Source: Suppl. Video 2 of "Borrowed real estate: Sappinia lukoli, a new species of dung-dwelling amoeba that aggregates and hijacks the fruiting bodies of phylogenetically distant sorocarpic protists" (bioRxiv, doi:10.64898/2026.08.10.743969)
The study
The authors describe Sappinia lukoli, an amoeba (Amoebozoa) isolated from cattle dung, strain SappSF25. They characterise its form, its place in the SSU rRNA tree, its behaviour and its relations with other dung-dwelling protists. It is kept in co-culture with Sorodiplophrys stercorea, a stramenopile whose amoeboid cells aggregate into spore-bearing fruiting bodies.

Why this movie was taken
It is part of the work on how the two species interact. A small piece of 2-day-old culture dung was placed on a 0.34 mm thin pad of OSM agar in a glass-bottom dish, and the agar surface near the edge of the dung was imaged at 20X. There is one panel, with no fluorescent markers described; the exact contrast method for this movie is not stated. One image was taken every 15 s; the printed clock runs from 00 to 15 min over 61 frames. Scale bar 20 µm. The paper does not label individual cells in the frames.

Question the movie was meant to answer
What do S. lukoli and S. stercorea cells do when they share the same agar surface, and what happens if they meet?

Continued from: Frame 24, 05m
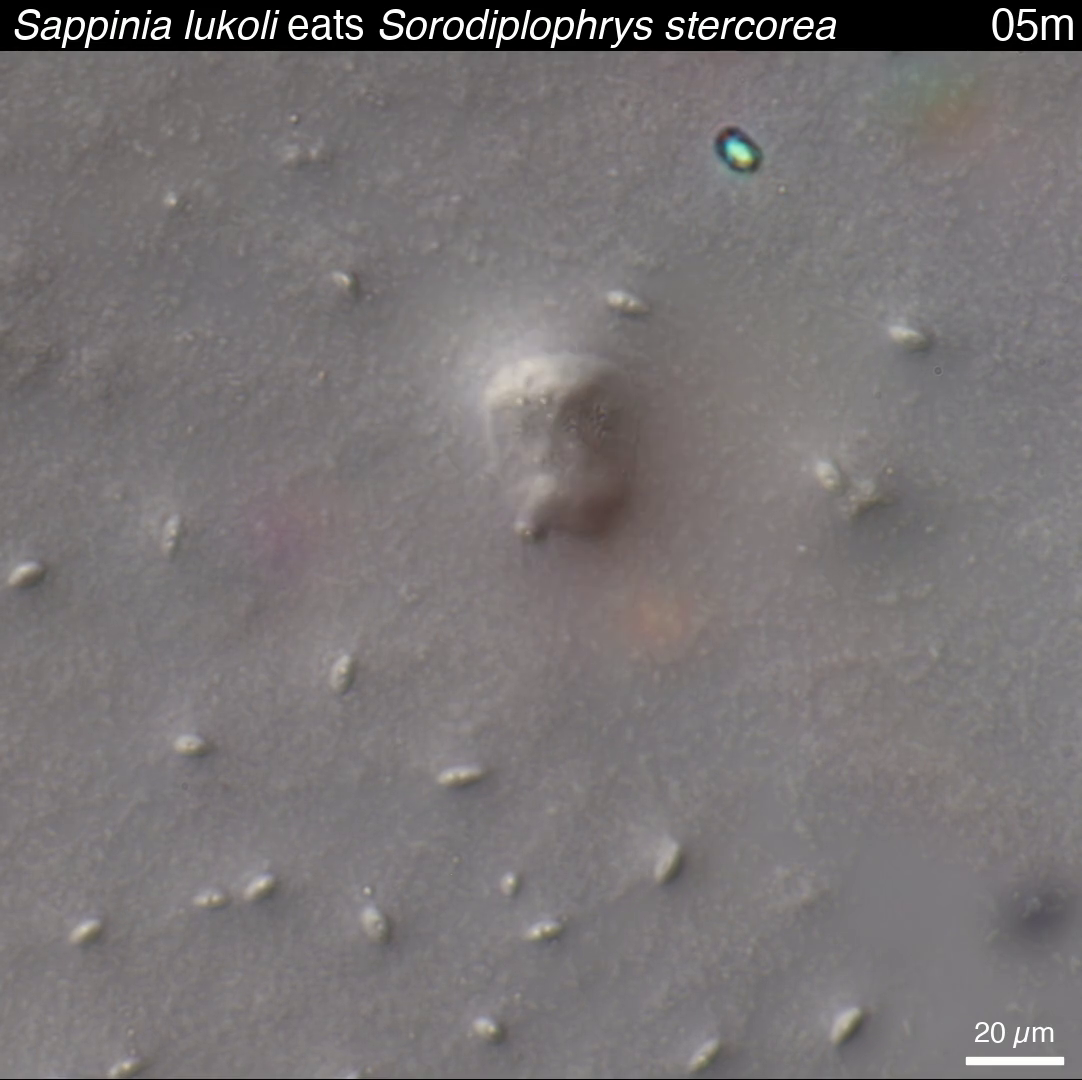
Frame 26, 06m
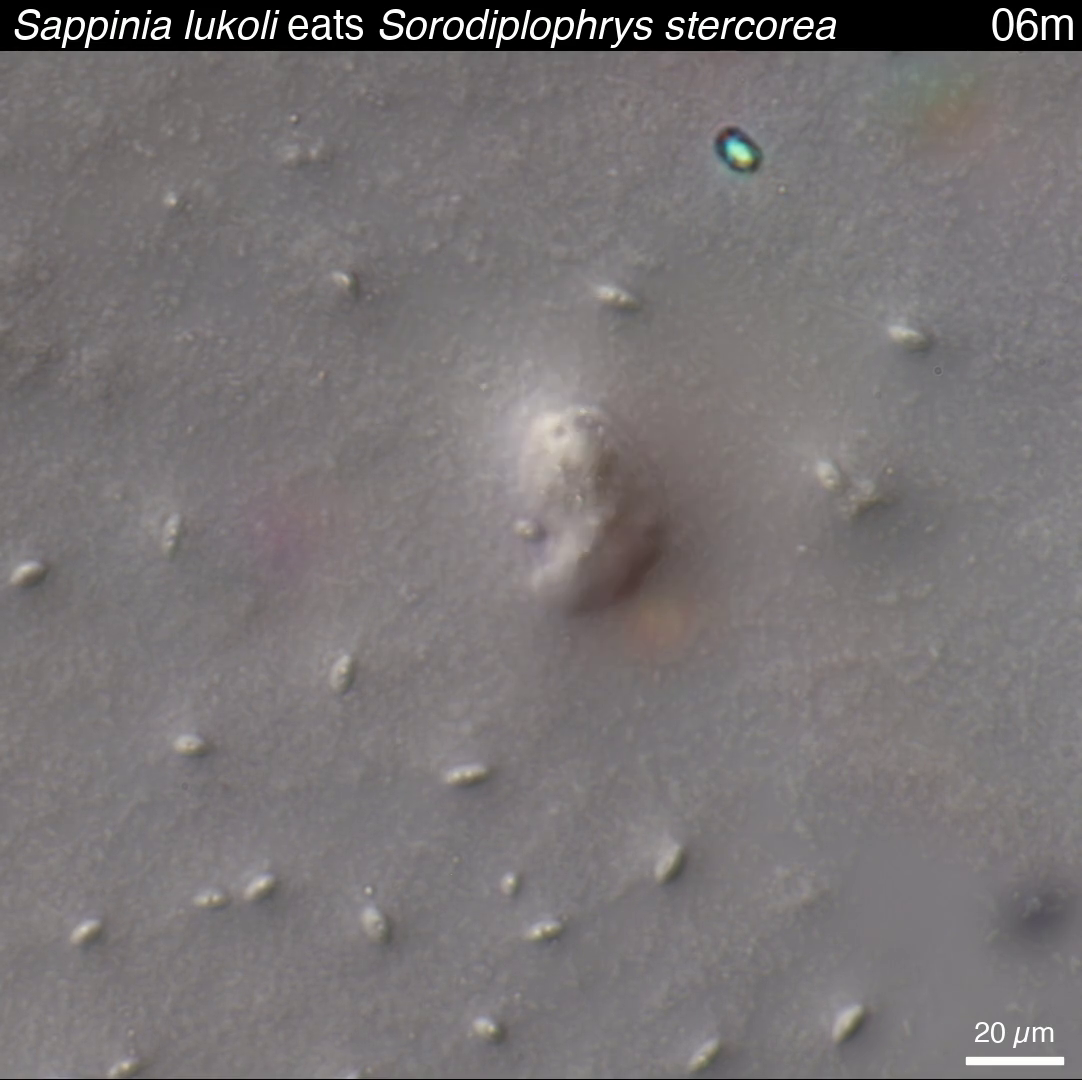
The amoeba slides past its second presumed *S. stercorea* without engulfing it, so the partial covering in my last note was probably overlap or an abortive cup. Its front first veers to the side away from the prey, re-exposing the spindle cell's outline. It then broadens back toward the prey's side ahead of it, leaving the small cell in a shallow notch along the flank. This notch could begin a lateral wrap, but with no membrane visibly closing, simple bypass fits equally well.

Over about 30 seconds the front gains roughly 15 µm and the rear about 10 µm, both fairly steadily. The cell therefore lengthens, probably because actin-driven protrusion outpaces rear contraction. The compact, granular rear shows a small round spot that may be a vacuole; it cannot be linked to feeding.

The prey stays still despite contact. The first cell touched has reversed: it slides about 2 µm back along its long axis, toward the place where the amoeba met it. Its earlier outward shift was therefore not sustained flight. Undisturbed cells glide at similar speeds.

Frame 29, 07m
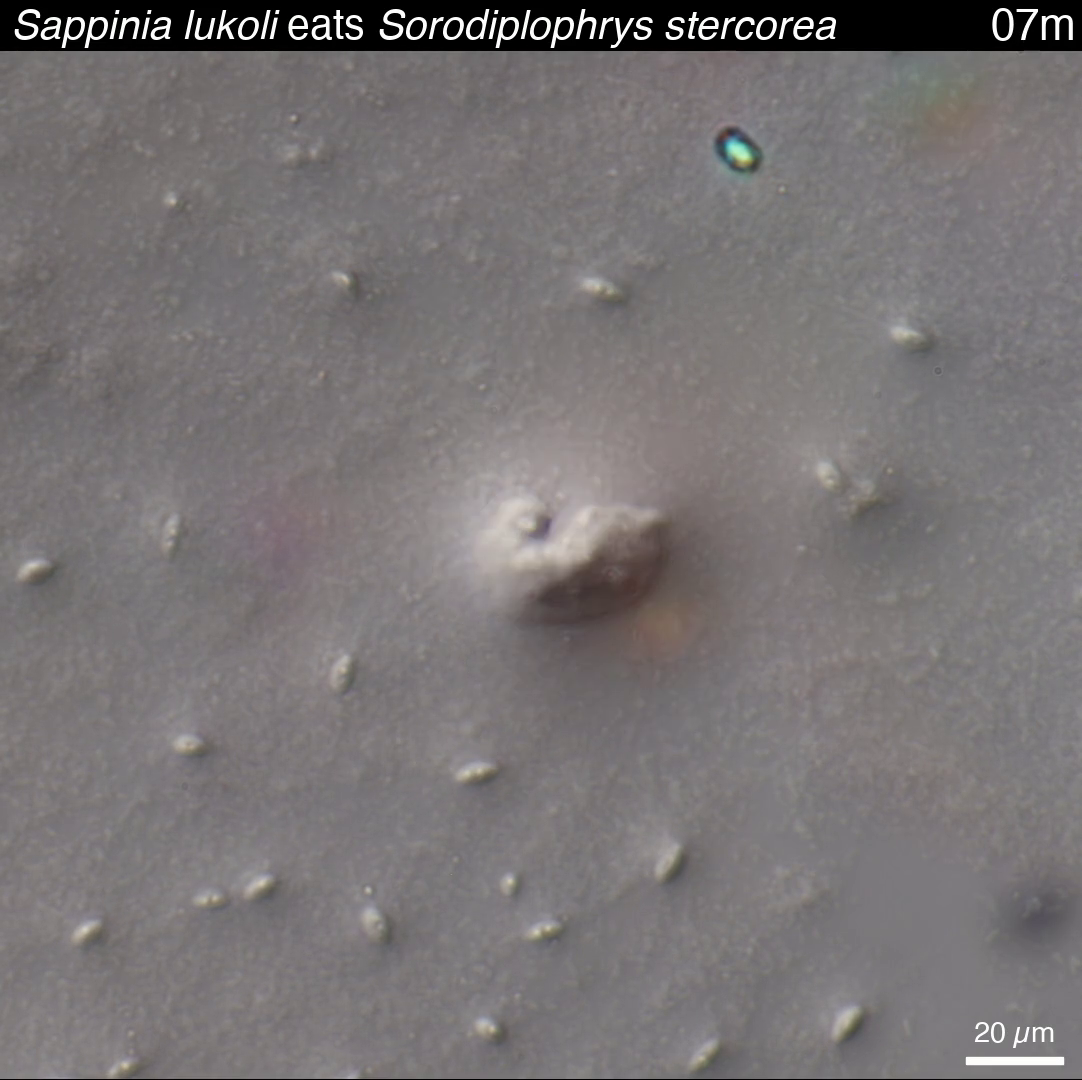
The amoeba stops bypassing its second presumed *S. stercorea* and begins to wrap it, so the flank notch I read as possible bypass in the last note now looks like the start of a phagocytic cup. A lobe from its former front first pushes around the prey, reaching roughly 10 µm further sideways in 30 seconds. In the last 15 seconds it stops spreading outward and curls back around the prey's far side, leaving a narrow gap facing the amoeba's own body. A competing lobe on the opposite side appears early and is quickly withdrawn.

Membrane adhesion to the prey, with actin assembly shifting to the cup's rim, could produce this curl. Meanwhile the granular rear moves up about 20 µm and the cell swings across its old axis, probably feeding cytoplasm into the wrapping side.

The prey barely moves, and its outline is still visible within the pocket. No sealed food vacuole is seen, so the cup could still fail.

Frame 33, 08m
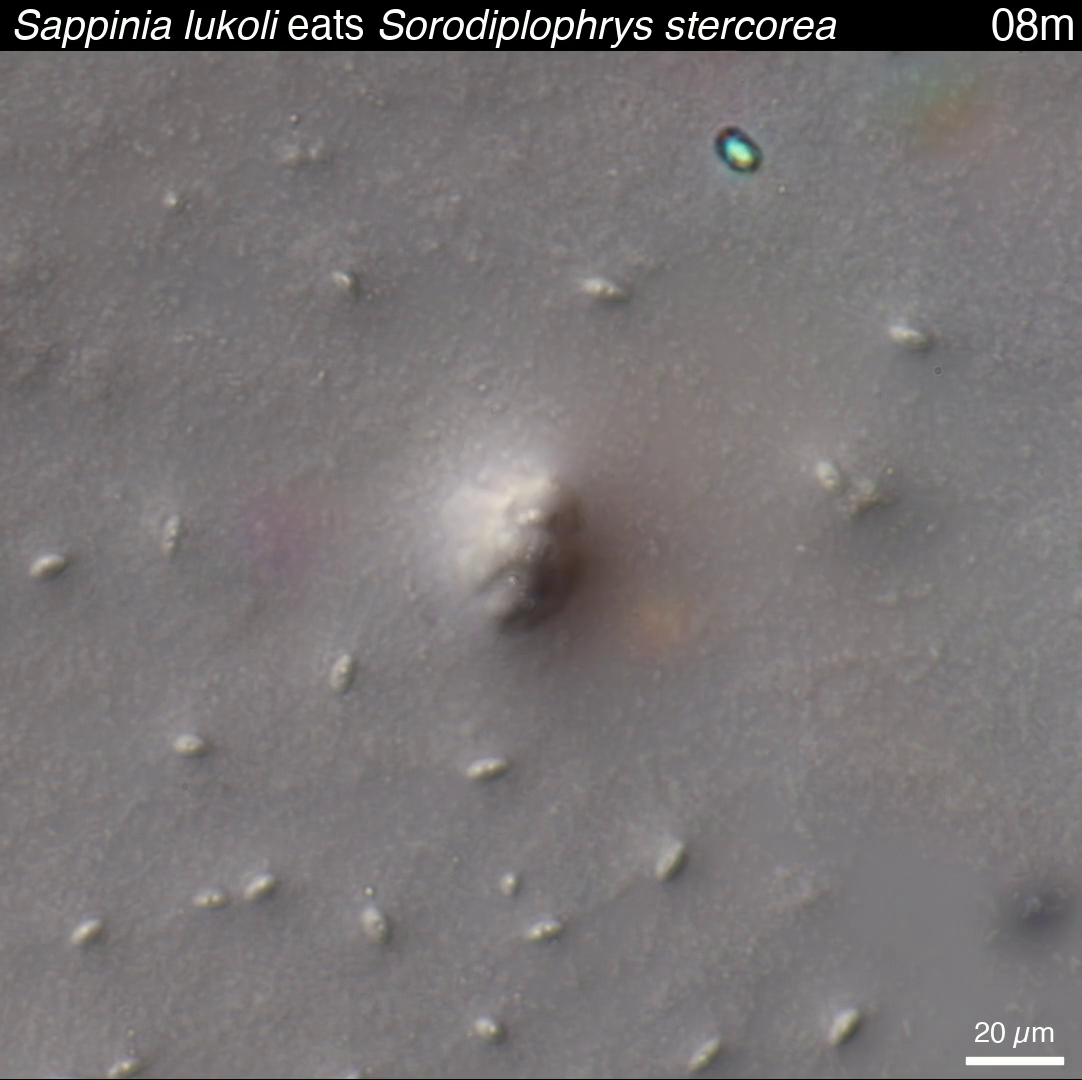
The amoeba closes its pocket around the second presumed *S. stercorea*, making this the strongest sign of phagocytosis so far. The gap facing its own body narrows steadily over about 45 seconds and is gone by the end, and no separate prey outline remains. A refractile spot persists where the prey lay, probably its inclusions seen through or beneath the amoeba.

Most of the closure comes from the body moving to the prey: the granular rear draws in nearly 20 µm, mainly in the first 30 seconds, then slows. The cell shortens from about 40 µm to a compact dome near 30 µm, with little net advance. Actomyosin contraction probably brings the rear up while actin at the cup rim brings the lips together.

Membrane fusion cannot be resolved, so the prey could be sealed in a food vacuole or merely covered. If the amoeba crawls off and leaves nothing behind, ingestion is confirmed. Two uncaught spindle cells glide about 2-3 µm, as before.

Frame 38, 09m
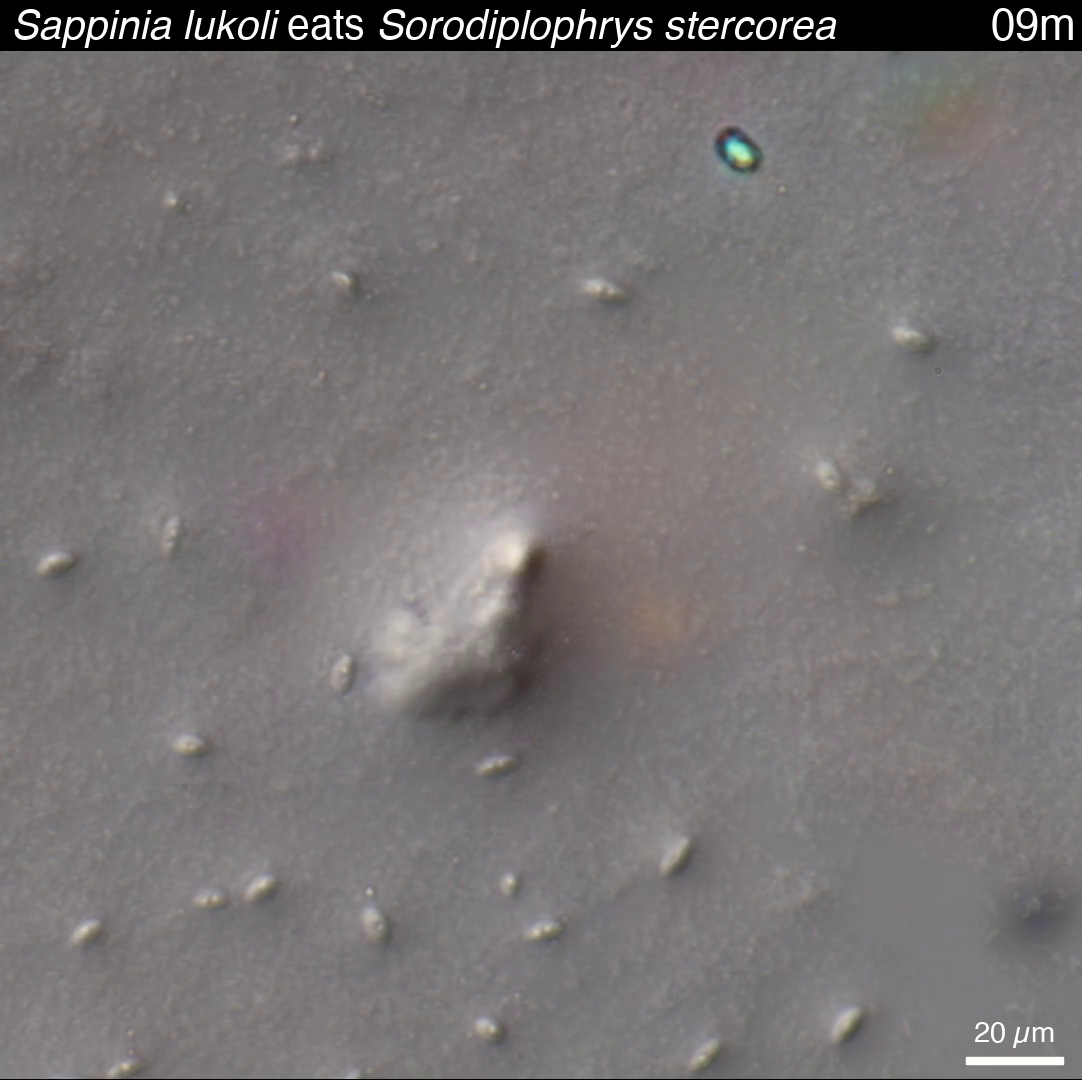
The amoeba has probably ingested its second presumed *S. stercorea*: it begins to crawl off without leaving a spindle cell on the agar it uncovers. The bright refractile spot, which may be the prey's inclusions, stays fixed for about 45 seconds, then travels roughly 8 µm with the rear. Transport in a food vacuole would explain this, but prey stuck to the rear surface, or an inclusion of the amoeba's own, would look similar, and no vacuole is resolved.

Crawling restarts in steps. The dome first remains nearly in place and loosens, a side lobe by the spot swells and is then withdrawn, and the cell stretches into a ridge as its front gains about 15 µm. In the last 15 seconds this front spreads to about 30 µm wide, probably as actin assembly regains one dominant site.

The broad front now lies a few micrometres from one spindle cell and about 10 µm from another. The nearer stays still; the other glides about 2 µm, like distant cells, so neither clearly flees.

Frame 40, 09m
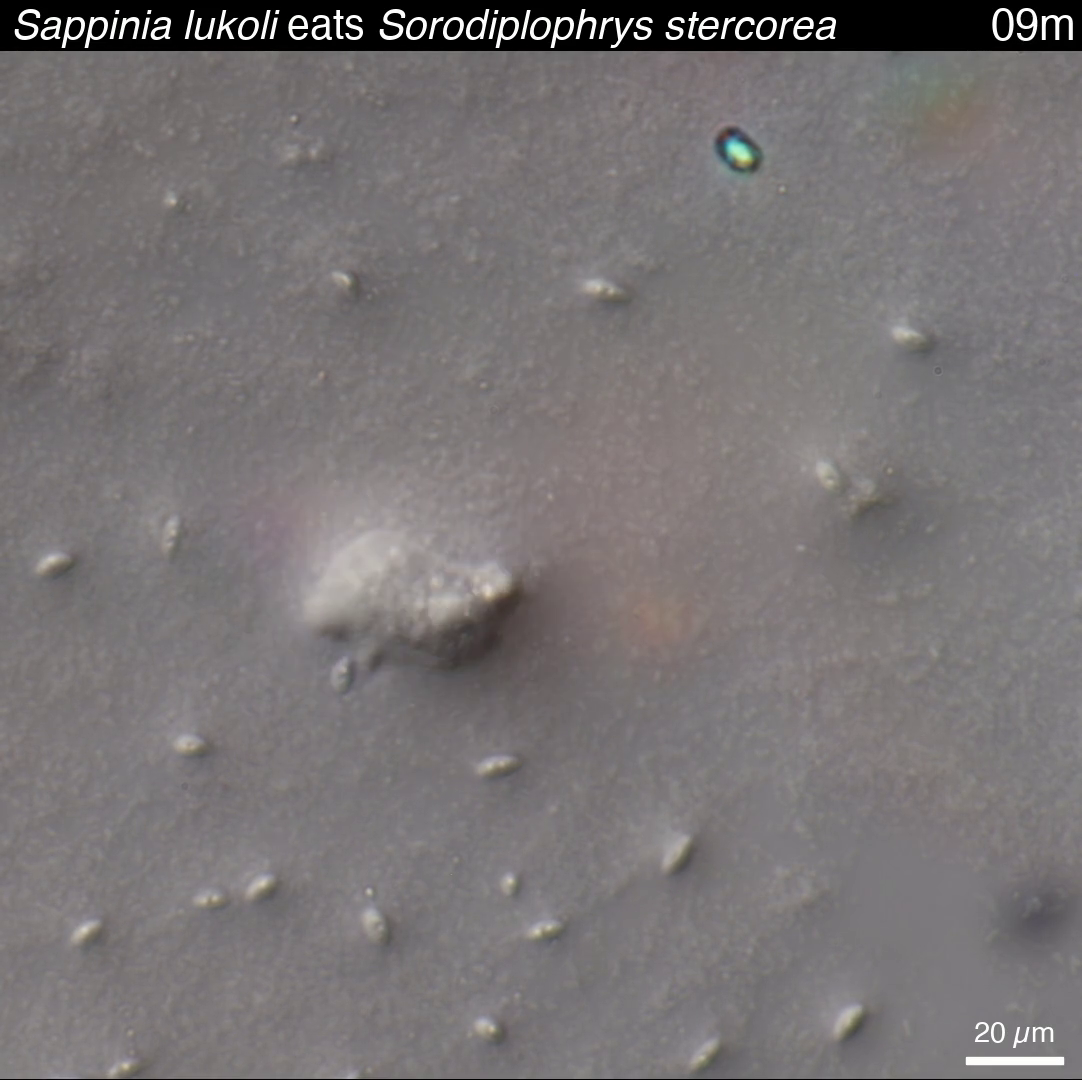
The amoeba abandons its advancing front and builds a new one on the flank, turning by roughly a right angle in about 30 seconds. The broad front starts to collapse in the first 15 seconds as a smooth lobe swells beside it. By the end the old edge has drawn back about 10 µm, while the new lobe has gained about 13 µm. Probably actin assembly has switched sites, with contraction redistributing cytoplasm into the new lobe.

The turn carries the cell past the nearest spindle cell, which stays still and uneaten. A small, tapered body now lies between it and the amoeba's margin. It could be a retraction fibre left by the withdrawing front or an attempted hold on the prey, but a previously covered particle is also possible.

The refractile spot travels another 8 µm or so with the granular rear, and no spindle cell appears on the agar uncovered behind it. This strengthens the case that the second prey was ingested, though no food vacuole is resolved.

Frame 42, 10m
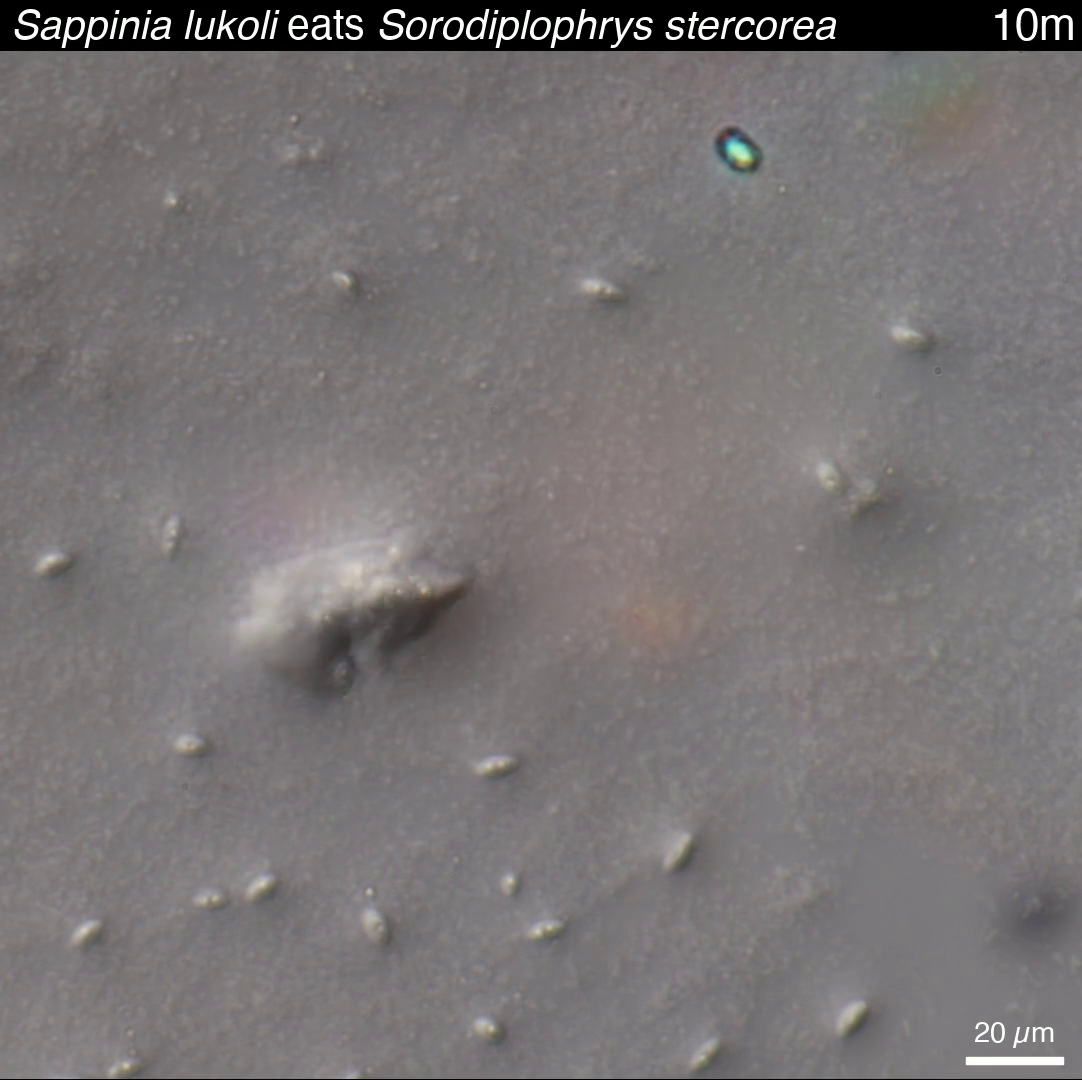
The amoeba turns back onto the spindle cell it seemed to be leaving and brings this third presumed *S. stercorea* within its margin, so my last note's "carries past" was premature. A smooth lobe first swells beside the prey, then spreads over and around it in the last 15 seconds. The prey does not move, and its outline remains visible as a small ring in the lobe, which fits a forming phagocytic cup; simple overlap is also possible, as in the first encounter. No sealed food vacuole is seen.

The small tapered body now looks like one of the amoeba's own short projections across a notch from the lobe, more consistent with a retraction fibre or a second cup lip than a particle.

Meanwhile the opposite front advances about 14 µm and the granular rear about 11 µm, tapering to a point, so the cell engages prey without stopping, unlike during the second capture. The refractile spot fades among other granules and can no longer be followed, but the agar behind stays bare, still favouring ingestion of the second prey.

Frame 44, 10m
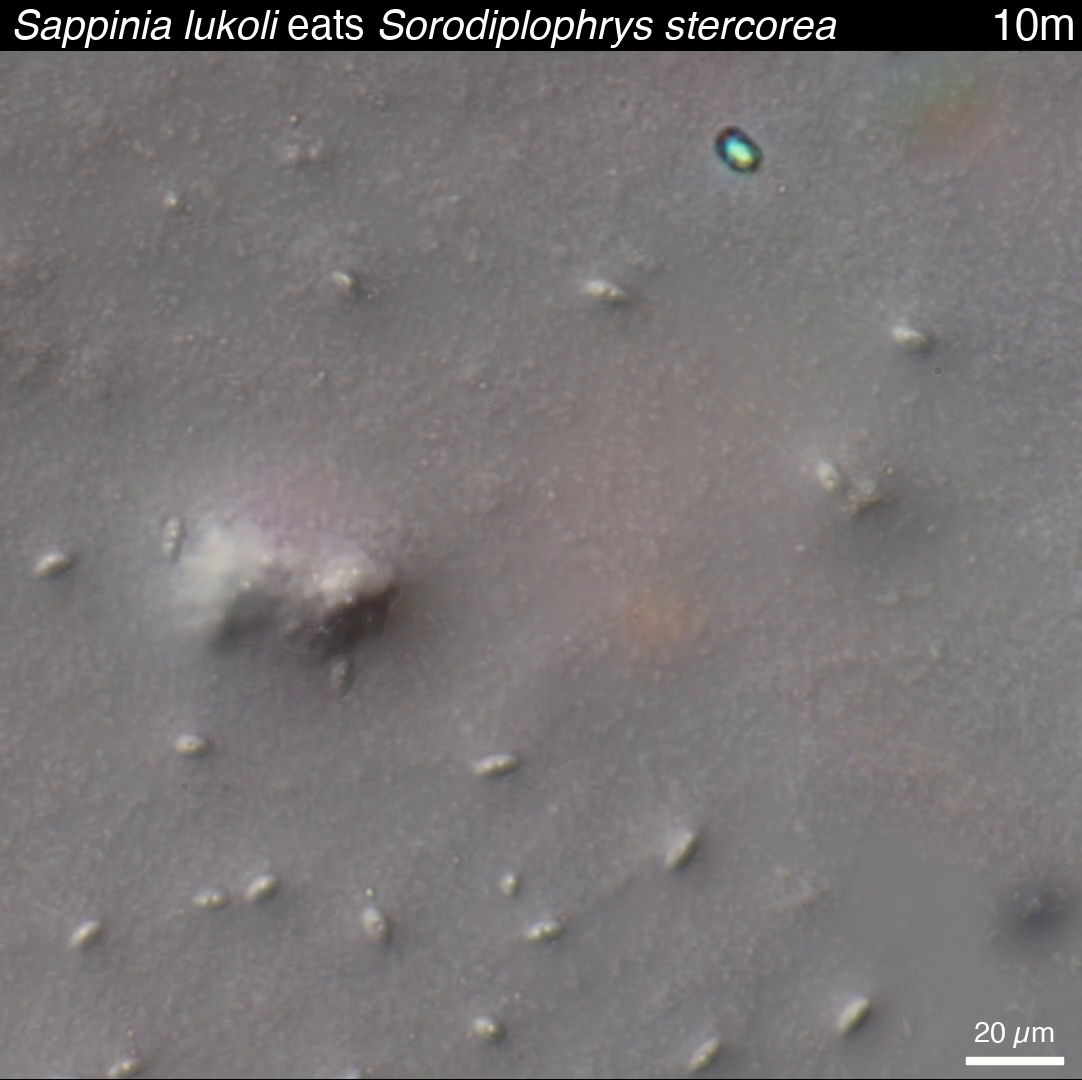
The amoeba lets go of its third presumed *S. stercorea*, so the forming cup I suggested in my last note was an abortive cup or simple overlap. Over the first 15 seconds the lobe around the prey narrows and the notch beside it shrinks. In the next 15 the lobe is gone, leaving the spindle cell on the agar just at the amoeba's margin, unmoved and with its outline intact. It looks less refractile than its neighbours, but shading beside the tall amoeba could explain that, so damage cannot be inferred.

Actin assembly probably shifted to the leading front, starving the side lobe. The front gains about 12 µm and the rear about 15 µm, both fairly steadily, and the pointed rear rounds up, consistent with contraction. So far three contacts have yielded one probable ingestion; weak adhesion, prey differences or chance could explain the failures.

The front now reaches the edge of a fourth spindle cell, which stays still. No engulfment is visible there yet.

